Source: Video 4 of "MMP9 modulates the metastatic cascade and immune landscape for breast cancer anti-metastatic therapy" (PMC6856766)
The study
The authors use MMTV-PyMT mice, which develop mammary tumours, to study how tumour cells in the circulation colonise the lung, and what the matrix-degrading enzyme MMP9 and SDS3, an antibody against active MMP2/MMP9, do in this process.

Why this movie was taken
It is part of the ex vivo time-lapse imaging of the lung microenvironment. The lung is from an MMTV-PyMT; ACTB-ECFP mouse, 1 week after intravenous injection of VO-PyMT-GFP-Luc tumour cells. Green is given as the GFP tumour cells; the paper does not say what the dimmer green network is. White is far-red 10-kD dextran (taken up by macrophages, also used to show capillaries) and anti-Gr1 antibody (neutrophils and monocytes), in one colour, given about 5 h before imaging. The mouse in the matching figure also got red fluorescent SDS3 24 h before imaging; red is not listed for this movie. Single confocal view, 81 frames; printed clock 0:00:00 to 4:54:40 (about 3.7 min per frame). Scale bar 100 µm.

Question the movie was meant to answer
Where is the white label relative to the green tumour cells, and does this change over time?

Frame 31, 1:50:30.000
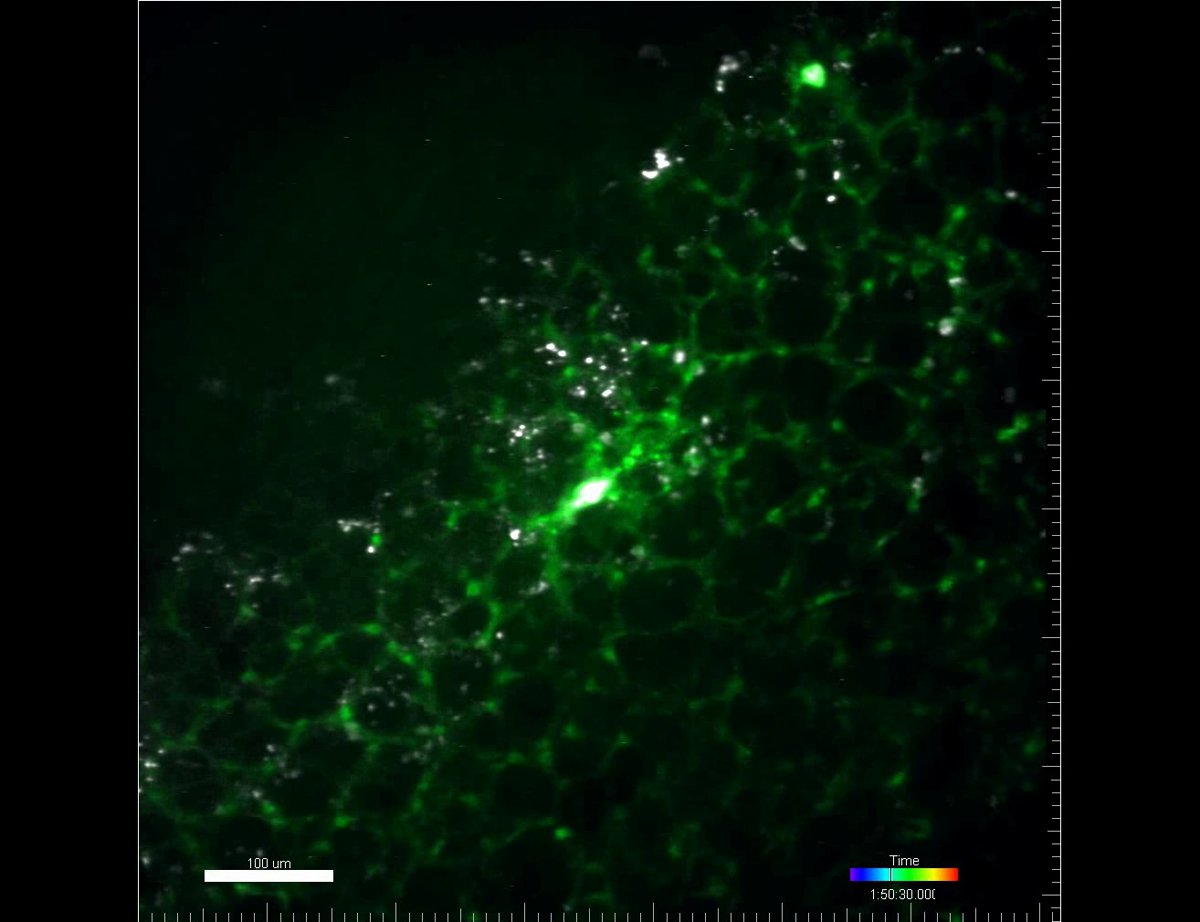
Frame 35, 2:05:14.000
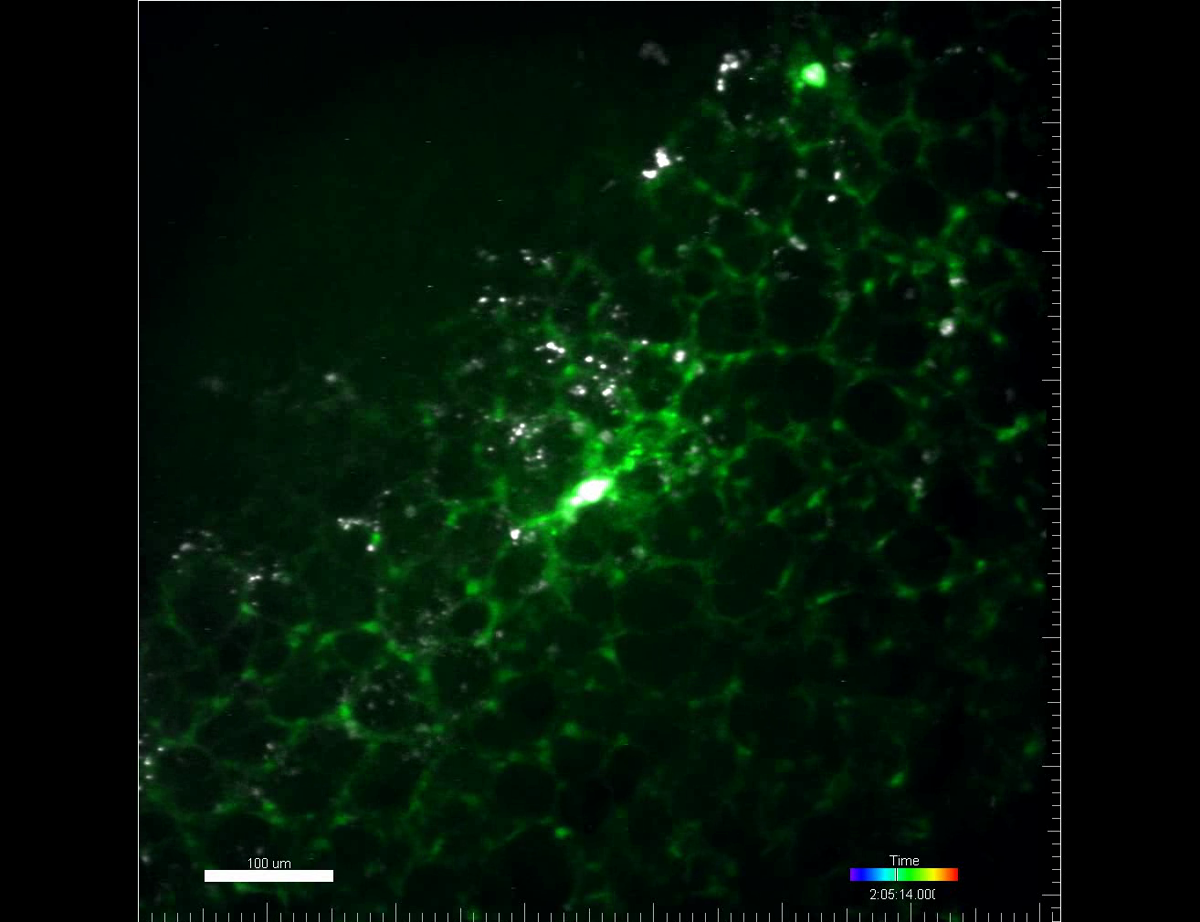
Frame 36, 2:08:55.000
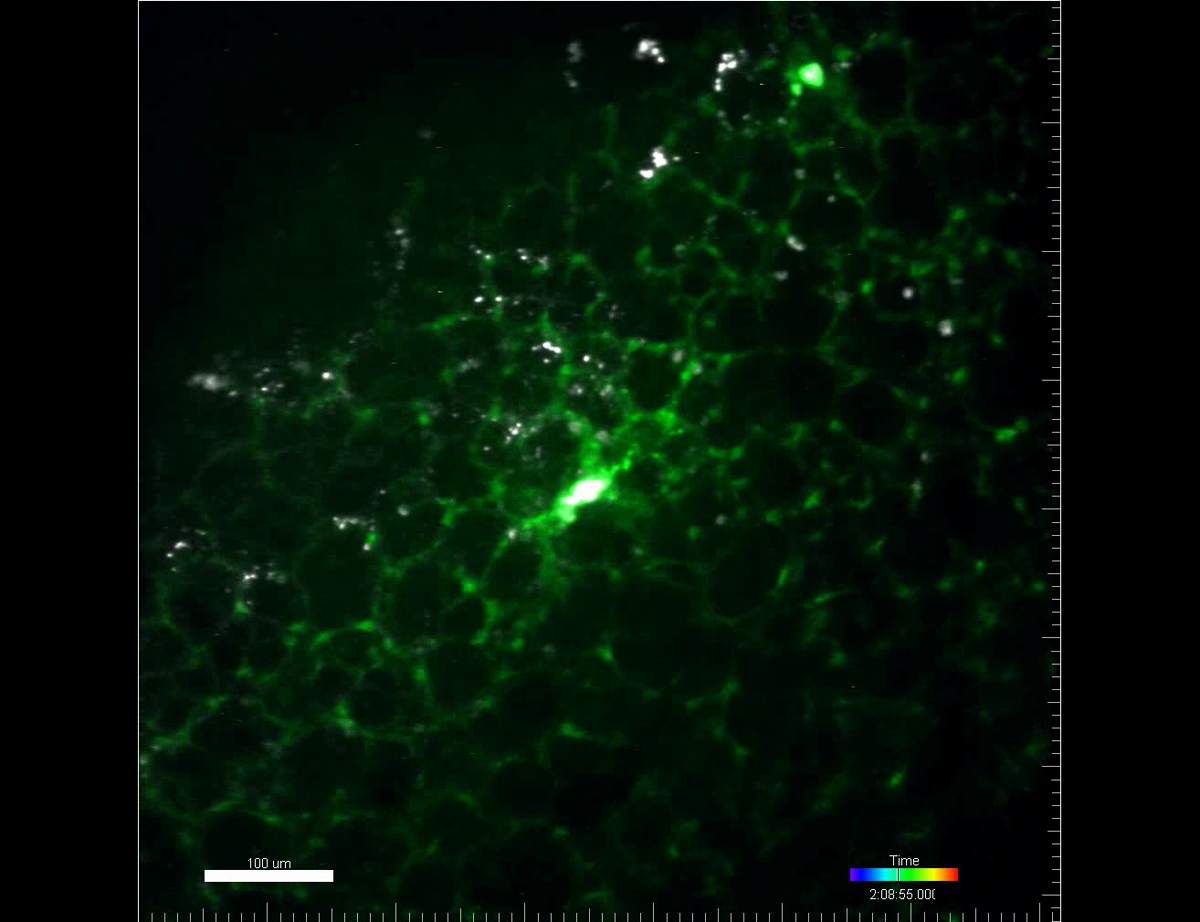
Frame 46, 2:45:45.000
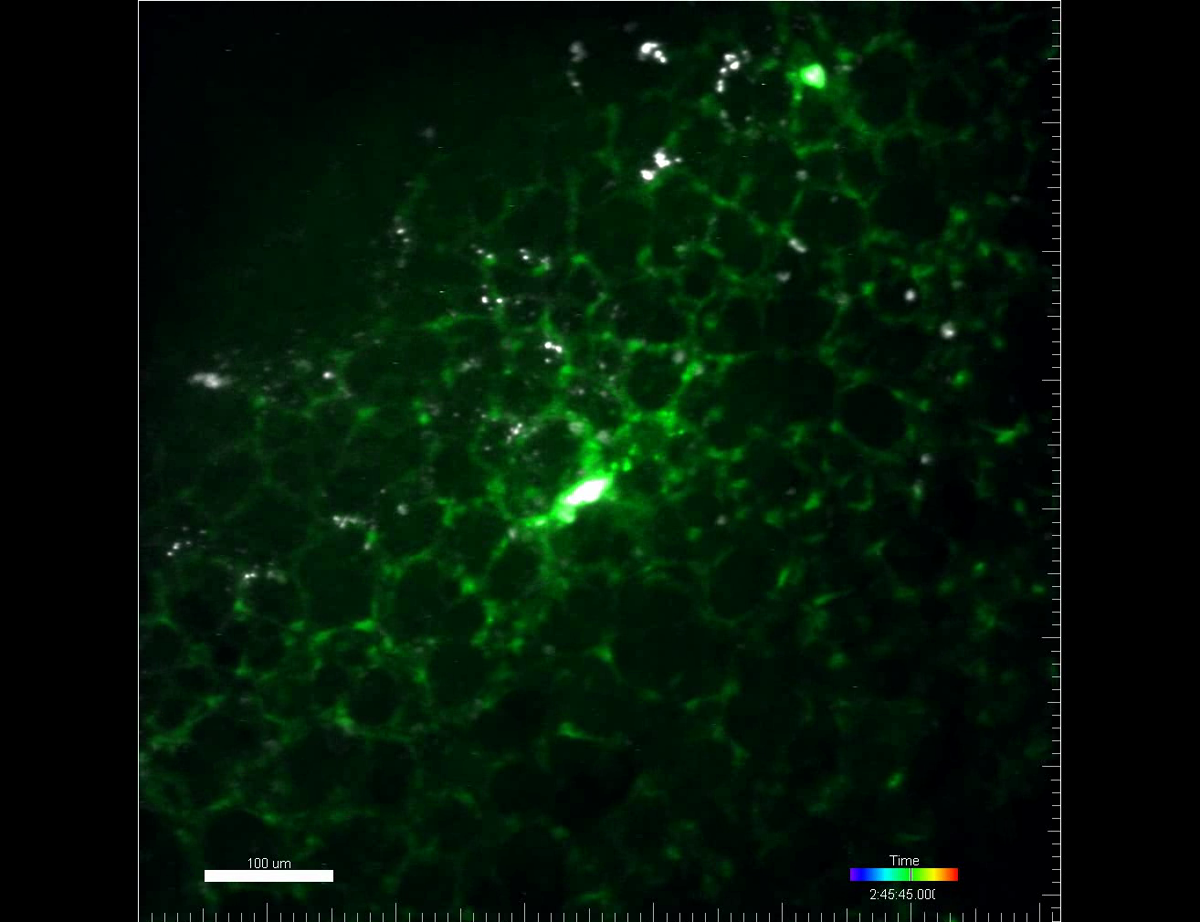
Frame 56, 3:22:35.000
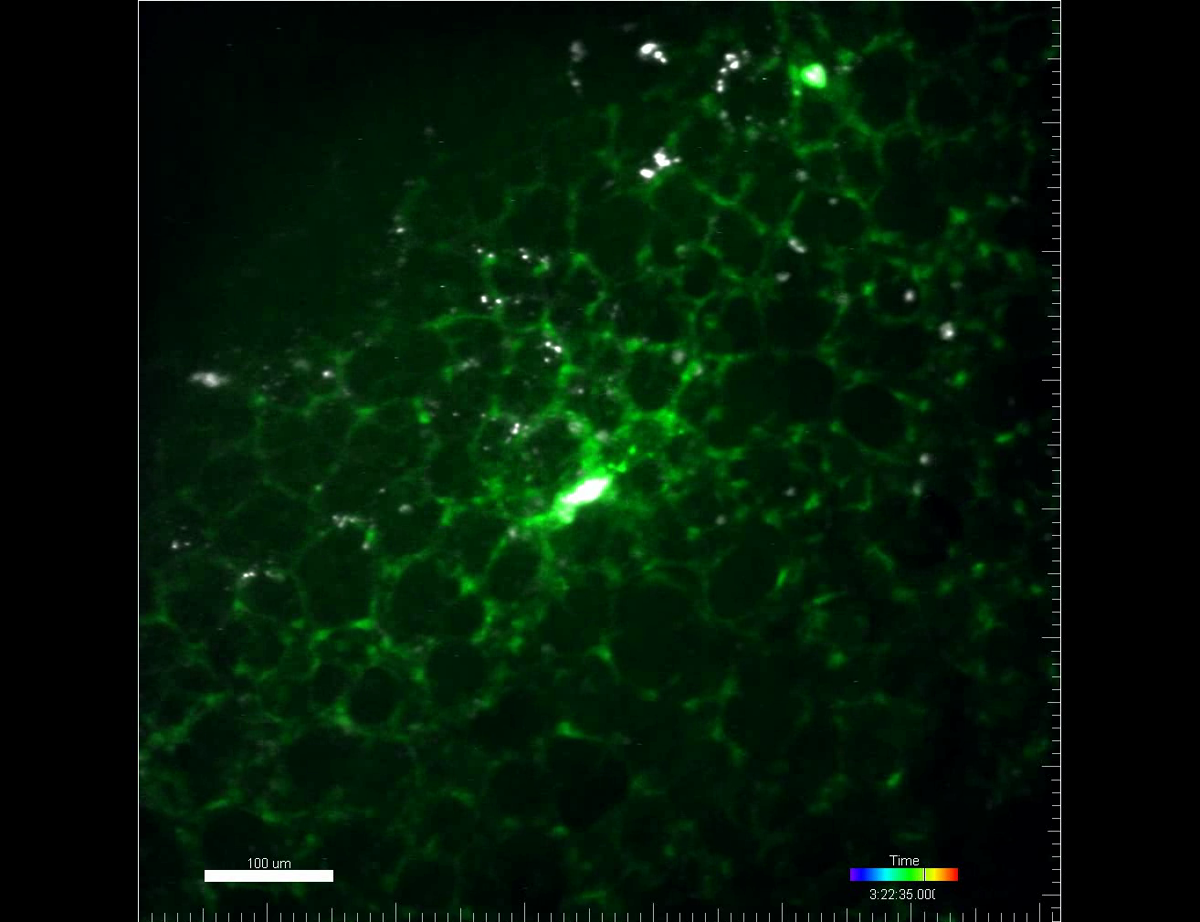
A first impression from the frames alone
A small GFP-bright spot, at first also far-red positive, moves about 44 µm along the alveolar wall away from the large tumour body. Seen: between about 2:20 and 2:31 one spot shifts along the wall at about 4 µm per minute, while neighbouring dextran puncta and alveolar outlines stay fixed, so tissue drift cannot explain it. Per the notes, in Video 3 it lies inside a crawling SDS3-bearing cell. Inference: an active-MMP2/9-bearing host phagocyte may be carrying tumour-derived cytoplasm away from the lodged cells. Early engulfment of circulating tumour-cell fragments by lung myeloid cells is known from other work, but export of material a week after arrival is not explained by the background. Host ECFP or autofluorescence remains a rival source.

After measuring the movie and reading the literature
Roaming labelled cells sometimes carry green specks
In one recording, a green speck near a lung tumour sits inside a roaming, antibody-labelled cell, but whether the green is swallowed tumour material, natural glow or leaked red light is untested, and steady movement away from the tumour is not shown.

Two things the interpretation needs are missing. What the green is cannot be tested here: there are no raw or spectral channels, and no tumour-free lung from the same reporter strain. Export was tested and not supported: linked green spots moved outward 54 times and inward 36 (p=0.073 even if independent).

The spot itself is real. Tissue moves at most 0.5 pixel per frame in this interval, while the spot goes a net 44 µm between frames 39 and 42. It does not glide along the wall: steps are about 13, 2 and 36 µm over dark alveolar face, and a weak spot stands at the frame-40 position already in frame 38. Only frames 40-42 match in green content (980, 948, 969; frame 39 is 772, frame 43 is 416). The 36 µm link is an inference: three nearer red objects exist, though they lack green.

Video 3 is the same recording with SDS3 shown. The spot lies inside red mobile objects in 6 of 6 frames, one of them probably merged cells. Elsewhere, 14 of 584 red-object detections carry strong green, four from this event, about eight episodes in all. Twenty of 26 strong green peaks near the tumour are in red; six are not, and among weaker peaks beyond 110 µm most are not.

Far-red alone gives no green (0 of 586). But green rises with red-object size (r=0.43), red is display-saturated, and strong green is the tail of a continuous range, as red bleed-through would also give. Phagocyte autofluorescence, documented in brain in green, red and far-red, fits the nearly white spot of frame 39. Dextran with green is not the rule: 5 of 113 far-red peaks in red cells. Ingested tumour GFP is my leading single reading at about 35%, less likely than its rivals together.

The paper reports SDS3+ cells swarming around GFP foci, dextran co-uptake, and SDS3 in monocytes and macrophages, with some nonspecific uptake; so carrying active MMP is not established for this cell. Figures 3B and S3 show no tracked green cargo. Lung myeloid uptake of tumour particles early after seeding is known (described). What could be new is only its timing, one week, in one recording, with cargo unproven.

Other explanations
1) Broad lysosomal autofluorescence in the carrier, about 30%. For: green, red and far-red together at f39; documented at 488, 561 and 638 nm in mouse microglia (brain only). Against: white/green ratio varies between spots (f50 52/2; f40 46/32), though dextran could vary independently. Untested: spectrum.
2) SDS3 red bleed into green, about 20%. For: median net green rises 0 to 5.8 with displayed red, p99 32-35 in the brightest bins; r=0.43 with area; red is display-saturated so the true ratio is unbounded. Against: most saturated red objects show no such spot. Untested: raw red intensity.
3) Host ECFP seen in green, about 10%. For: host is ACTB-ECFP. Against: cytosolic ECFP should fill the cell, not form a 5 µm spot (established knowledge).
4) Small live GFP tumour fragment or other, about 5%.
Separate from colour: mis-linking of different cells, about 30% for f41-42 and higher for f38-40 and f42-43, since the time step is 3.7 min and there are about 14 red objects per frame. Drift/refocus: excluded at f39-42; refocus is at f35-36. Far-red bleed into green: excluded for white-only transients, 0 of 586.

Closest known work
Nearest opened: PMC10067787, which says, citing Headley 2016, that particles from pioneer tumour cells in lung are ingested by successive waves of myeloid cells. Headley itself (PMC4892380) was tried and is not in the open collection. Same: lung myeloid uptake of tumour particles. Differs / left as new: a possible uptake at one week, in SDS3-labelled cells, in one recording, with cargo unproven. Also opened: PMC6337639 (review), patrolling monocytes remove tumour material and lung macrophages take up tumour microparticles; PMC8485030 (review), patrolling monocytes in lung capillaries about 10 µm/min healthy, 6.7 at 4 h and 1.5 at 24 h after tumour cells: the spot's steps of 0.5-9.7 µm/min lie within about that range, but the average of 4 is faster than the 24 h value; PMC10624656, phagocyte autofluorescence mimicking engulfed material, in brain.

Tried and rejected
Outward transport: 54 of 90 nearest-neighbour links outward, 36 inward, p=0.073 even if independent, which they are not. Following the wall: rejected. Drift or splice at f39-42: rejected. Far-red bleed as green source: rejected, 0 of 586 white-only transients. Bottom-right red corner as an SDS3-only bleed control: unusable, too dim (max 58), so no bright SDS3-only control was found. Whole-movie count of 1951 net-green transients: not used as evidence, because it mixes noise, compression blocks, the second GFP focus and saturated white pixels. A general green-plus-dextran cargo: not supported (5 of 113 far-red peaks in red cells; 3 of 10 other green-bearing detections). Guessed PMC ids for Headley and Hanna failed.

